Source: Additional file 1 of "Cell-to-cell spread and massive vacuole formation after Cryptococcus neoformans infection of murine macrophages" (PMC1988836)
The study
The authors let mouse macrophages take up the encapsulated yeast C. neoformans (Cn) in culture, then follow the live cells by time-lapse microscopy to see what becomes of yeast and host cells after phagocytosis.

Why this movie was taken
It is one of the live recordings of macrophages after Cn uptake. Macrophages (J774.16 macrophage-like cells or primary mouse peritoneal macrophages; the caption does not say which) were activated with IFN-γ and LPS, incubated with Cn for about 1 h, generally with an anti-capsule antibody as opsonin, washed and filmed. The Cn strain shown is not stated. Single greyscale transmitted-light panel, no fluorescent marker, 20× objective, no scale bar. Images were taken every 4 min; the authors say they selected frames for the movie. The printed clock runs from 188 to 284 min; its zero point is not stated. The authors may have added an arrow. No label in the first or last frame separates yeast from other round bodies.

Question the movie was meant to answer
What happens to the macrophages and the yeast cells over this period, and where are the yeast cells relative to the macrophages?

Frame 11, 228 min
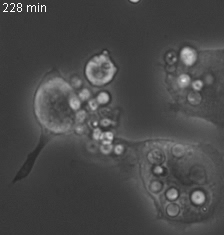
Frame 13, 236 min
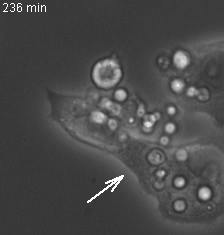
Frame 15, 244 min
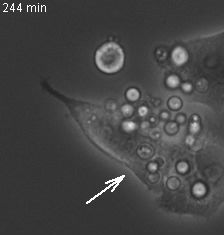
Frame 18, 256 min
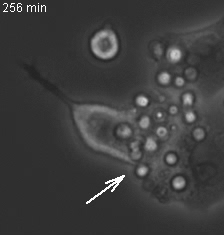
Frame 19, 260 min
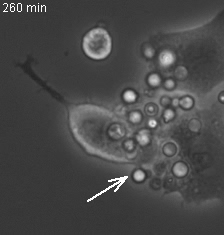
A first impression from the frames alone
Three compartments held by one living macrophage end up in its neighbour, and both cells survive. Seen: the granule-containing vacuole and a pair of yeast-like bodies lie in the lower macrophage until about 240 min. They cross the contact zone at 244-256 min and stay with the left macrophage when a gap opens at 280-284 min. Other bodies stay near the lower nucleus, so shared drift does not explain it. Known: lateral transfer of Cryptococcus between macrophages is described and considered rare. Inference: several compartments crossing together within about 12 min fits a temporary cytoplasmic opening or grouped release and re-uptake better than independent single-yeast events. Passage above or below a thin cell edge is not excluded.

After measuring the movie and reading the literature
A macrophage appears to take cargo from its neighbour
In one pair of living macrophages, a granular vacuole, and less certainly two yeast-like bodies beside it, start in one cell and end among the contents of the other, which is the event the movie's own caption reports.

A macrophage that has swallowed Cryptococcus may keep it, lyse, expel it, or hand it to a neighbour. The first reader proposed that three compartments cross together here and that both cells live. The evidence is one contact in one movie, and the decisive tests, z-sections and membrane or cytosol labels, cannot be run on it.

What holds: a granular vacuole and a pair of yeast-like bodies sit in the lower macrophage until 240 min. From 260 to 284 min all three bodies at the later positions keep their place relative to the tracked corner of the left macrophage within 3-6 pixels, while three of three lower-cell bodies wander by up to 15-37 pixels. A bright ridge lies between the two cells at 280-284 min, with the cargo on the left side. Neither cell lyses by 284 min.

What does not hold: the joint shift at 240-256 min is not special to the cargo. It is 29-34 pixels against a third cell, but lower-cell controls move 17-23 and another lower-cell body moves 37 without ending with the left cell. Net of two controls the cargo moves only 12-15 pixels. Distance from the vacuole to a control body does not grow steadily: it falls back to 68-69 pixels before reaching 88 in the last frame. Between 248 and 252 min the pair cannot be linked automatically, as single, pair and triple templates all prefer another place, and a seven-body assignment favours the reader's identities only narrowly. The pair template also slipped on a clear step, so the failure is not proof of a swap. The vacuole is followed by its texture, by eye; the pair is less secure.

Transfer of at least the vacuole is therefore likely, of all three moderately likely. The route is untested. A separating line visible at 232 min is not seen at 236-248 min, which fits an opening but also simple overlap, and 4-min frames could miss release and re-uptake.

The event is the movie's stated subject. Its caption says the top-left macrophage acquires multiple Cn cells from the infected macrophage, at the arrow, in 2% of infected macrophages. The text calls it fusion. Figure 1 shows a single-yeast case, Figure 2 shared yeast in fixed cells, and Figure 3 another process. Both proposed routes are in print: fusion-linked lateral transfer and sequential exocytosis and phagocytosis. Uptake of a donor portion is in print for Francisella.

What remains as new is one granular vacuole travelling with the yeast, in one event. The other movie cannot test it, and round bodies beside the supposedly uninfected cell from the first frame leave its starting state unclear. Interest is low.

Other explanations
1. Left cell lies over or under a thin donor process that still holds the cargo. FOR: no z information; Ma et al. describe the donor moving under the recipient first. AGAINST: 24 min of fixed position relative to the left cell; ridge between. About 0.15.
2. Swapped identities. FOR: failed links at frames 16-17, narrow joint assignment. AGAINST: G's granular texture by eye; spacing. About 0.05 for G, about 0.25 for the pair.
3. Mechanism, if transfer is real: transient opening or fusion, about 0.35. FOR: separating line at frame 12, none at 13-16, ridge later; authors say fusion. AGAINST: overlap hides phase lines; no content mixing shown.
4. Mechanism: grouped release and re-uptake, or uptake of a donor portion, about 0.5. FOR: in print for Cryptococcus and for Francisella in macrophages. AGAINST: no extracellular stage seen, but frames are 4 min apart.
5. Stage drift alone: AGAINST, different cells' bodies change relative position. Under 0.03. Drift plus lower-cell deformation does explain much of the 240-256 min shift.

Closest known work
Nearest: PMC1988836 (source, opened): same movie and cells, multiple Cn acquired. Left as new: only that a granular vacuole seems to go too.
PMC1976318 (Ma et al. 2007, opened at passages): lateral transfer of yeast in a membrane-bound compartment between macrophages, completed within ten minutes of membrane fusion; figure shows one yeast.
PMC9302974 (opened at passages): Dragotcytosis, sequential exocytosis and phagocytosis between touching macrophages; the alternative route.
PMC6499538 (opened at passages): macrophages engulf a portion of a live neighbour with Francisella and cytosol (merocytophagy); other pathogen, but the donor-portion idea is in print.
PMC6746390 (not opened, abstract only): conidia shuttled from neutrophils to macrophages with phagosome transfer.

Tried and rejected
Group displacement at 240-256 min as evidence of crossing: rejected, since lower-cell controls move 17-23 px and non-transferred D moves 37 px. Single-patch, pair and triple templates: fail across frames 16-17; one further pair link (14-22) crashed the script and gave no result. Joint assignment: not decisive. Brightness profiles from G to B: crossed by yeast halos, cannot time a boundary. Second movie: unresolvable. Search for organelle transfer between macrophages: nothing close.

